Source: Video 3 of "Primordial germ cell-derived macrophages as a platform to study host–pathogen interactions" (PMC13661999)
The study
The authors differentiate cultured chicken primordial germ cells into macrophage-like cells (PGCdMs, labelled PGCdMac here), compare them with bone-marrow-derived macrophages, and use CRISPR/Cas9 to delete MyD88, an adapter protein in Toll-like receptor signalling.

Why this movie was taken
To follow live PGCdMs given bacterial lipopolysaccharide (LPS). Labels show at least two scenes: Scene1, MyD88 knockout (KO) + LPS, at the start, and Scene2, wild type (WT) + LPS, at the end; they appear to play one after the other. Grey is the transmitted-light (phase) image. Green is EGFP; the knockout cells come from a line with a CSF1R-eGFP reporter, active in myeloid cells. A third channel, "pHrSE", is probably a pHrodo dye (red, brighter at acidic pH), but its use here is not explained. The printed counter runs from 0 in the first frame to 150 in the last; its unit is not given and it may be a frame number. LPS dose for this movie, frame interval and scale are not stated.

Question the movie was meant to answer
How do macrophage-like cells with and without MyD88 look and behave over time in LPS?

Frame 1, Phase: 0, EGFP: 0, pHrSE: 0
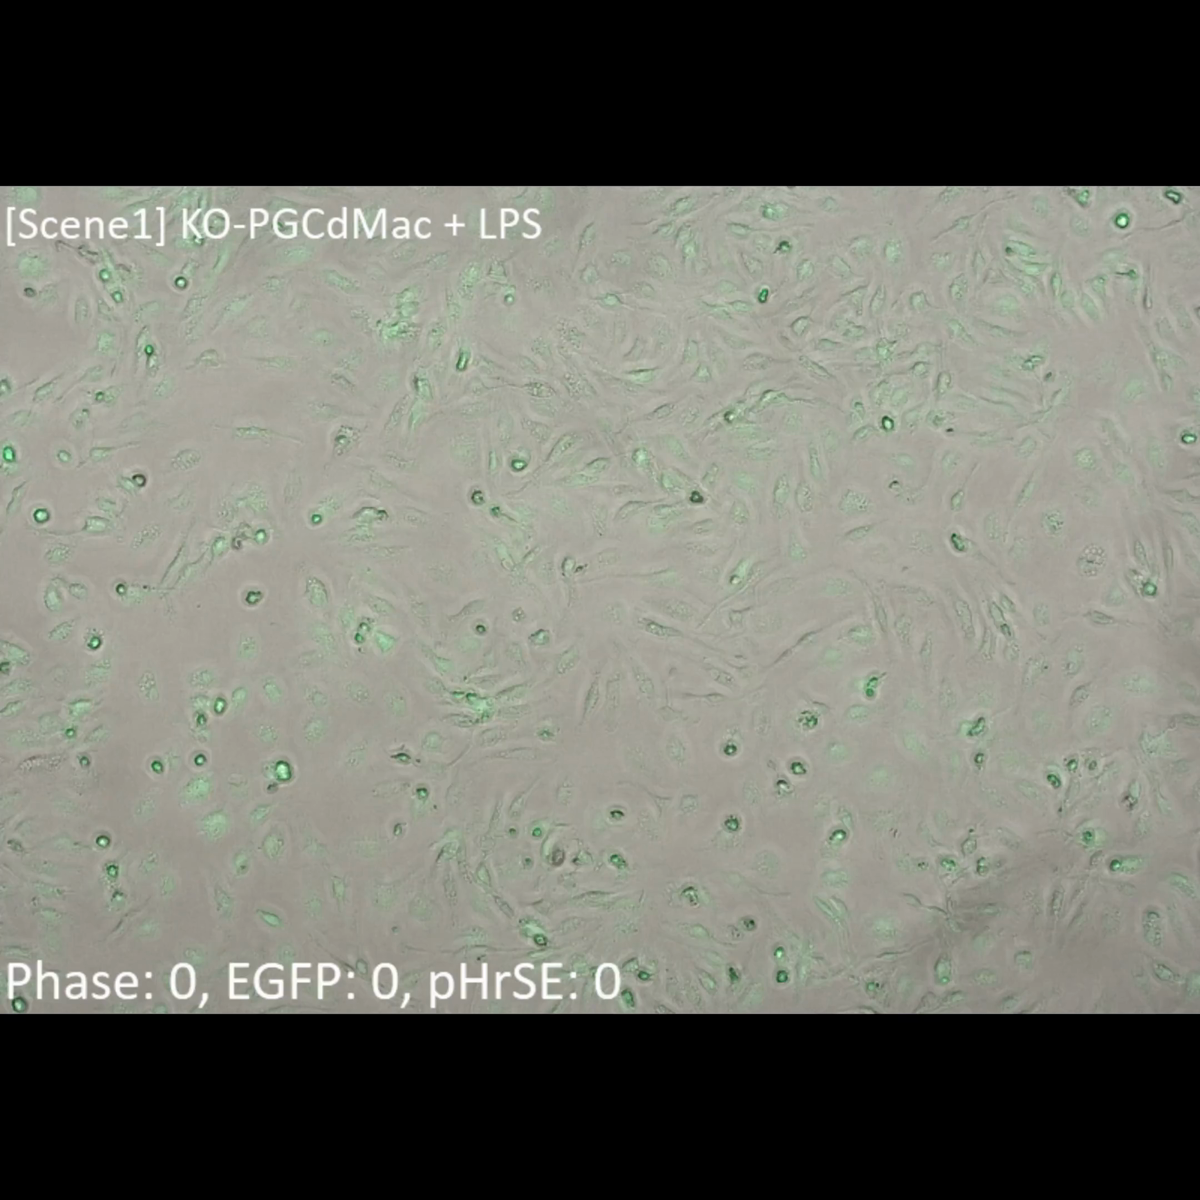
These are chicken macrophage-like cells grown from primordial germ cells, germline precursors redirected into a myeloid fate, and here they lack MyD88. Macrophages normally crawl over a surface, engulf particles and debris into vesicles that acidify, and sense bacteria through Toll-like receptors. LPS engages TLR4, and MyD88 links the receptor to kinases that activate NF-κB and inflammatory genes. Mammals have a second, TRAM–TRIF branch, but chicken TLR4 is thought to lack a functional version of it [PMC7601408], so losing MyD88 should remove most of the LPS response. The movie asks what these cells can still do without it.

At counter 0 the knockout culture is mostly adherent and well spread. Many cells are elongated with tapering processes, while others are flat and broad, so MyD88 is not needed for adhesion or spreading. Several flat cells are packed with granules or vacuoles, probably endocytic compartments or lipid. The CSF1R-eGFP reporter is on at varying, mostly low levels, consistent with myeloid identity. Scattered rounded cells look brightest, but rounding thickens a cell and concentrates its signal, so this need not mean more transcription; they may be loosely attached, dividing or dying. No pHrSE signal is evident. In the companion movies cells of both genotypes light up in this channel after eating pHrodo beads; no such cargo is labelled here, so its absence says nothing about their ability to engulf and acidify. The counter rises 2.5 per picture, so it is a clock, probably in minutes.

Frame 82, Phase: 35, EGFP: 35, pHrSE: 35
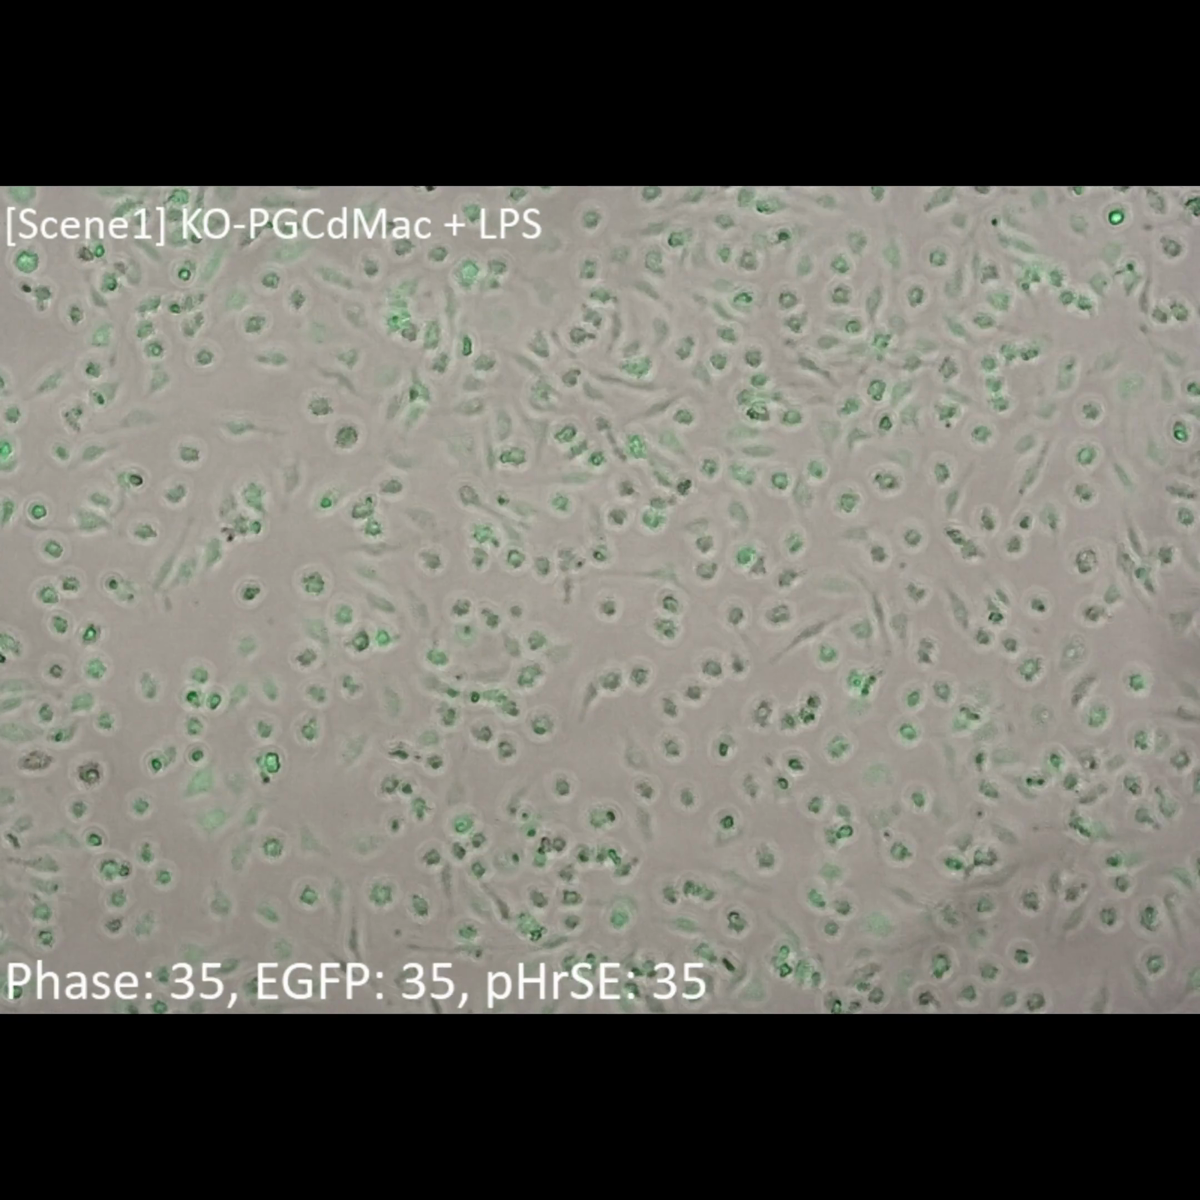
The knockout macrophages abandon their spread shape almost together, so they can still undergo a strong, culture-wide change without MyD88. They stay flat and elongated, with little net migration, until about counter 23. By 30 scattered cells across the field have pulled in their processes, and by 35 a large share are compact and round, many with lumpy edges, among spindle-shaped cells that hold on.

Rounding requires adhesions to release and cortical actomyosin to contract. So many cells doing this without obvious daughter pairs argues against division; stress or early death is more likely. Most rounded cells keep EGFP, which lytic rupture would release, so their membranes are probably still largely intact. Their compact signal fits the earlier thickness explanation.

LPS could act through a MyD88-independent route. Imaging or handling stress alone looks less likely: in the companion movie, knockout cells labelled as given only pHrodo beads still have many spindle-shaped members at this stage. That is not a matched untreated control, so a pH, temperature or preparation difference between wells remains possible. No pHrSE signal is evident. The early loss of granular detail probably reflects focus.

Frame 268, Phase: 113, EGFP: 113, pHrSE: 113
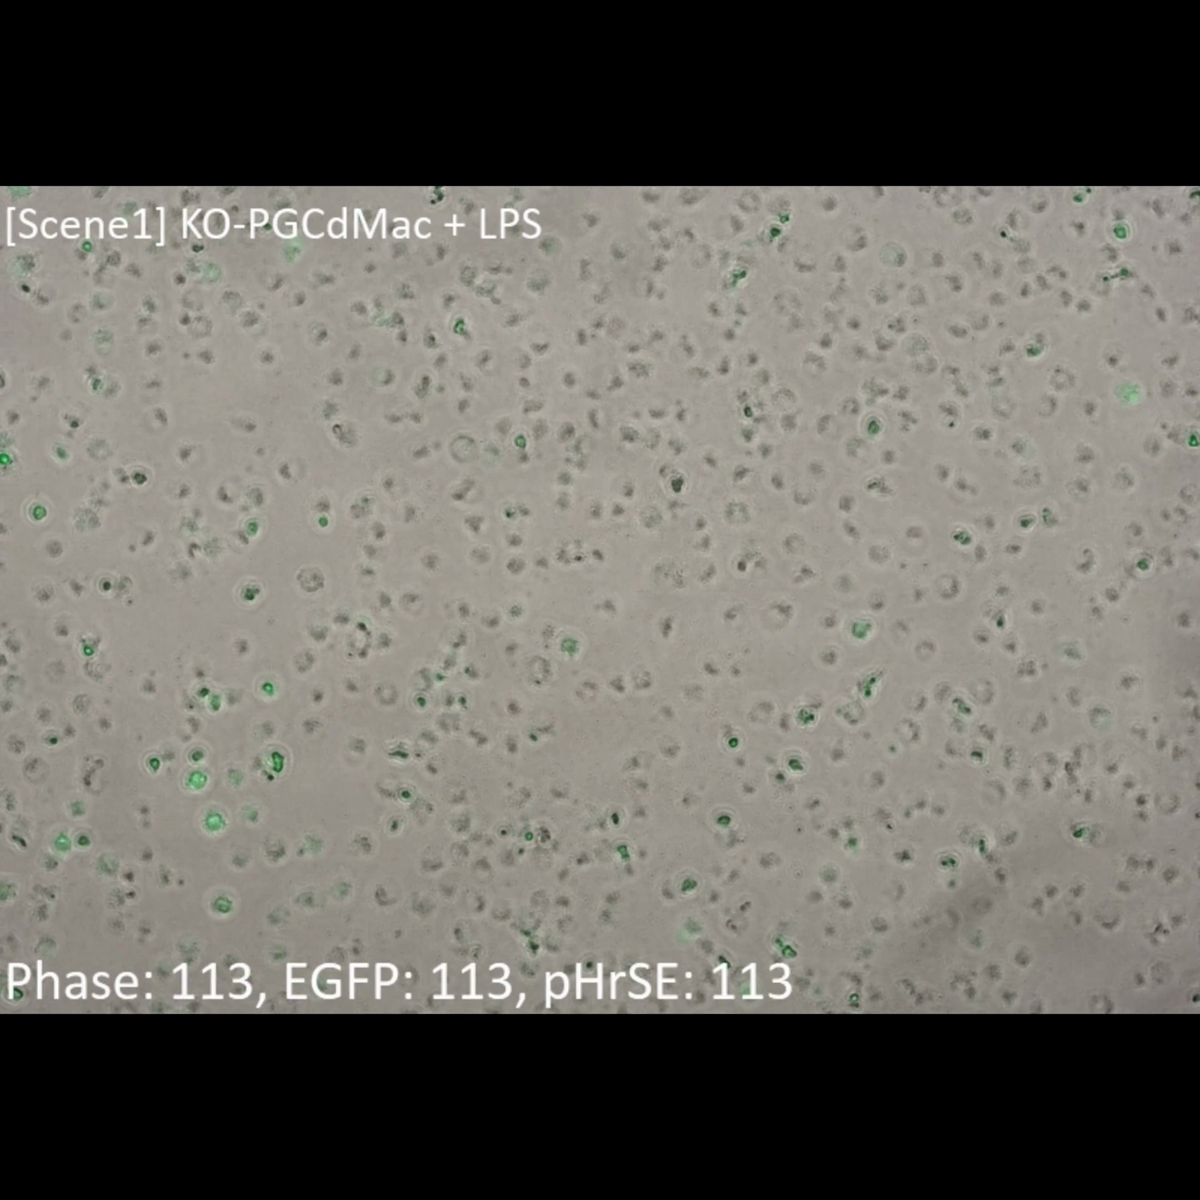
The knockout culture is now dying, in two steps. First, nearly all the remaining spindle cells round up by about counter 48, with EGFP still inside. Then, between about 60 and 85, cell after cell loses EGFP and its crisp bright rim, leaving flat grey remnants with dark centres or pale, swollen outlines. The loss slows afterwards, and by 113 only scattered cells are bright.

Soluble EGFP probably leaks out as the plasma membrane fails, while the dilution of cell contents lowers phase contrast. Bleaching or promoter shutdown would not readily explain both changes, or bright cells beside empty ones; bead-fed knockout cells in the companion movie also keep their EGFP for the whole counter. About 45 units separate half-maximal rounding from half-maximal EGFP loss. Apoptosis ending in secondary necrosis would fit that order, but if the units are minutes the whole sequence is fast, and pyroptosis or another lytic death remains possible without caspase or membrane-integrity markers.

Remnants largely stay in place, with no obvious clearance by neighbours, and no pHrSE signal appears. This strengthens the early-death reading of the rounding. Imaging stress alone is a poor explanation, but LPS still cannot be separated from other differences between the wells.

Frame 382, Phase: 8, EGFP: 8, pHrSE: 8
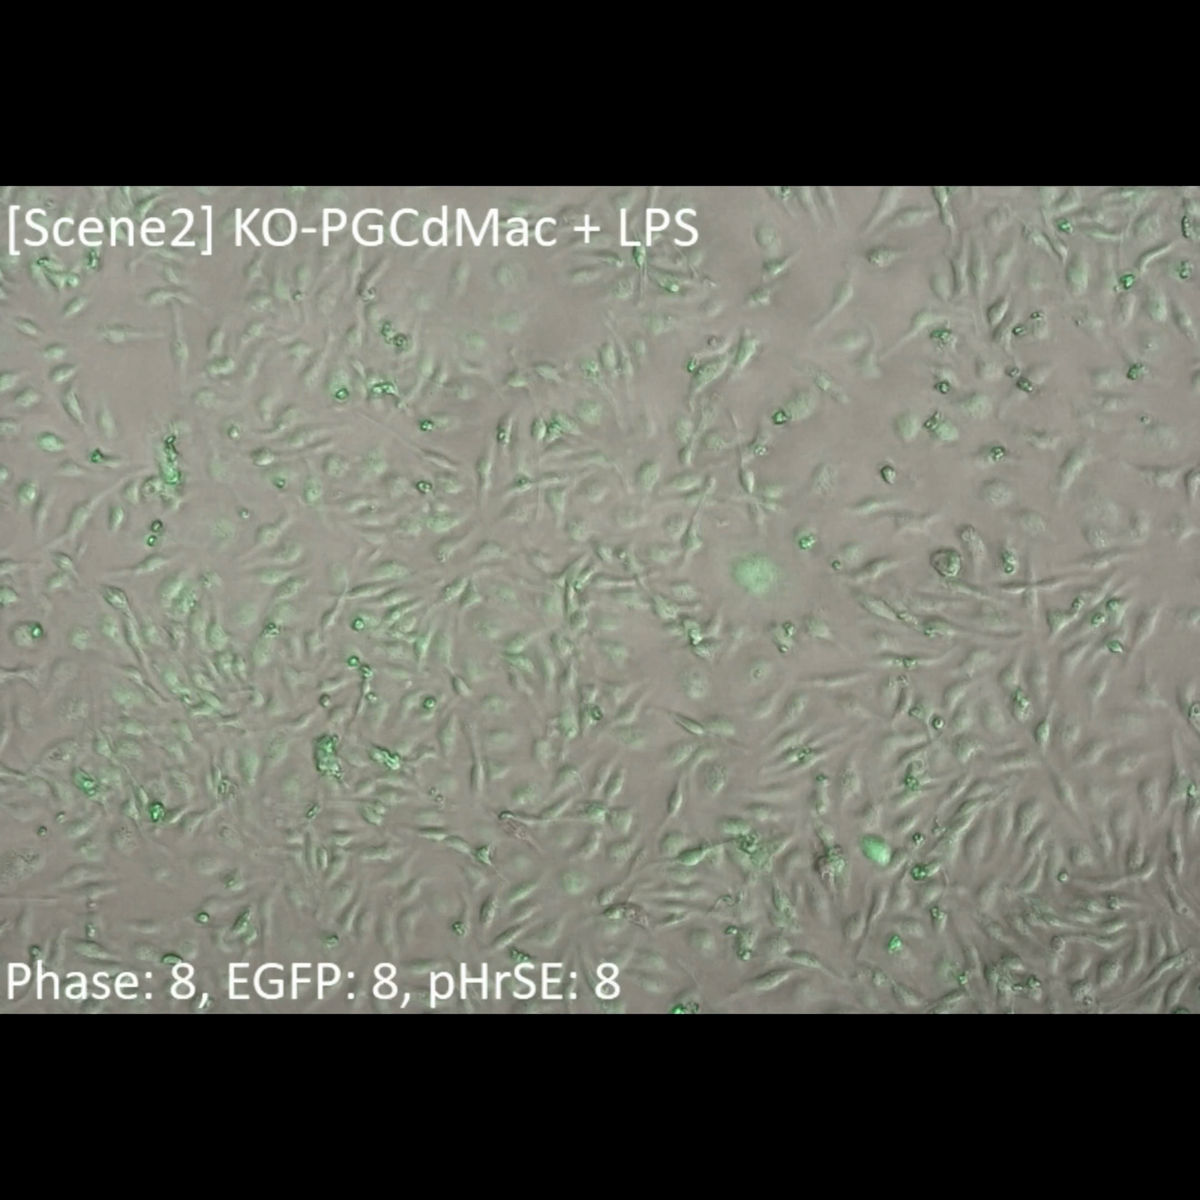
The first knockout culture ends essentially dead. From 113 to 143 a few remaining EGFP-bright cells fade where they sit, as expected if the last membranes fail one by one. The remnants neither respread nor visibly disappear, so no surviving macrophages are clearing them.

The living cells now in view are not a recovery. The counter has restarted on a second field, also labelled knockout plus LPS, so the wild-type comparison is still to come. These cells are more crowded, adherent and mostly spindle-shaped, in places lying side by side, probably because neighbours constrain their spreading. Weak reporter signal in most again fits myeloid identity; the brightest are compact cells and clumps, present from the start.

From 0 to 8 shapes and positions barely change, and EGFP in the cells holds steady, so there is no early leakage; only the background tint weakens. Whether this field also rounds up near 30 will test how reproducible the collapse is, but not whether LPS causes it.

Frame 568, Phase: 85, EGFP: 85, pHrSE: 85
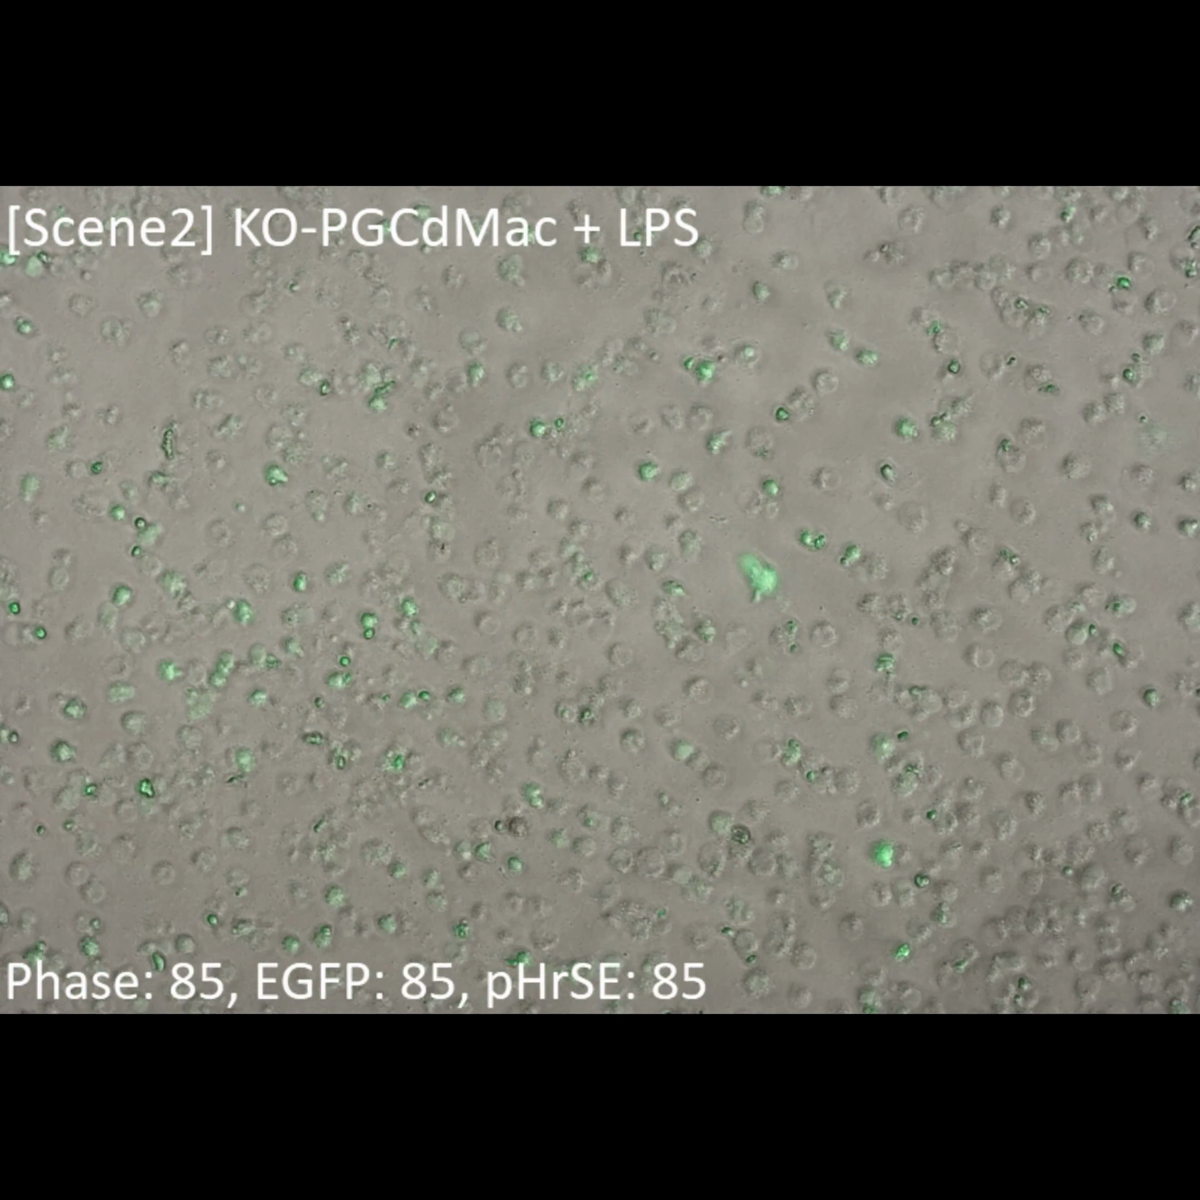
The second knockout field goes through the same two-step death on nearly the same schedule, so the collapse was not peculiar to one patch of cells. The macrophages stay spread to 20, many have rounded among spindle-shaped neighbours by 33, and almost all are compact and EGFP-filled by 45. A few pale, swollen cells appear by 58, and by 85 most have become EGFP-poor, granular remnants, again consistent with membranes failing well after rounding.

The matching timing despite denser packing suggests a shared trigger, such as LPS or the culture conditions, more than local crowding. Both fields may come from one well, however, so they may not be independent repeats.

The timing still varies between cells. One unusually large, broad cell stays spread past 58, then contracts and brightens by 73, as expected when its EGFP is concentrated into a thicker body. It keeps its signal at 85, perhaps because its greater size or adhesion delays collapse. No convincing pHrSE signal appears.

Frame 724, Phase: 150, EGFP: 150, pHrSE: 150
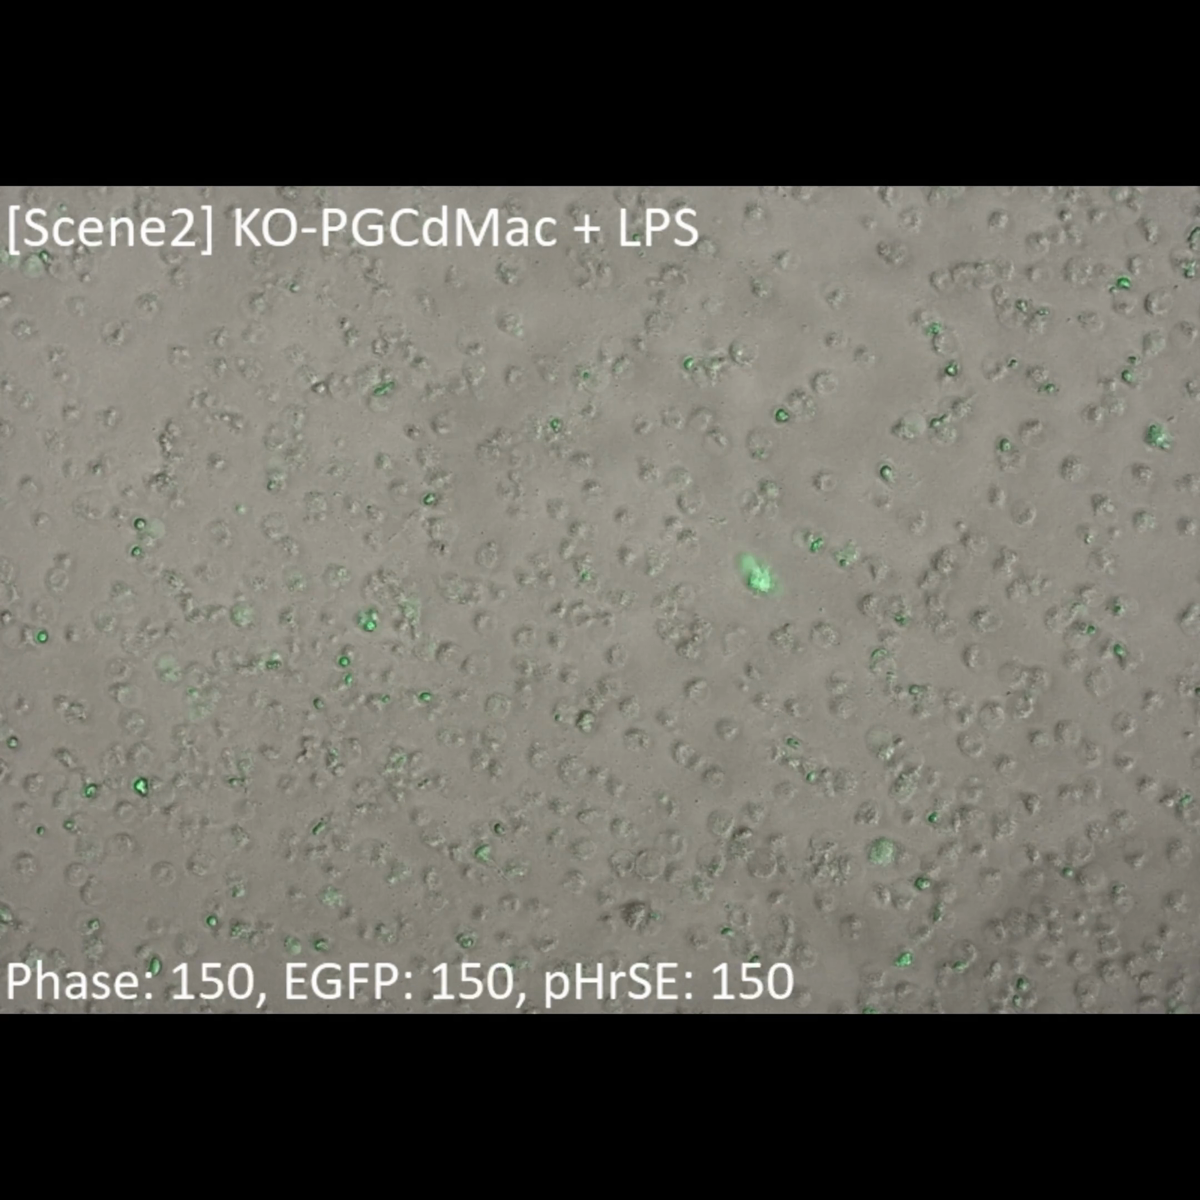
The second knockout culture completes its death, with no sign of recovery. Most remaining EGFP-filled macrophages lose their signal by about 105, and the rest fade more slowly, as expected when few intact cells are left.

One compact, bright cell swells into a pale, still faintly EGFP-positive body by 95 and stays that way to 150. Dilution by swelling could explain some of its dimming, along with partial leakage, so fading need not mean abrupt rupture. By contrast, many small, shrunken bodies stay bright to the end, perhaps sealed apoptotic fragments or condensed corpses that trap EGFP.

The large broad cell contracts further into a lumpy body by about 118 but keeps its signal. Another, faint and spread at 85, becomes compact and bright by 150. Late contraction therefore delays death in a minority rather than marking clear survivors. Neither visibly clears neighbouring remnants, and pHrSE remains unconvincing. Without the wild-type cells, none of this can yet be tied to MyD88 loss.

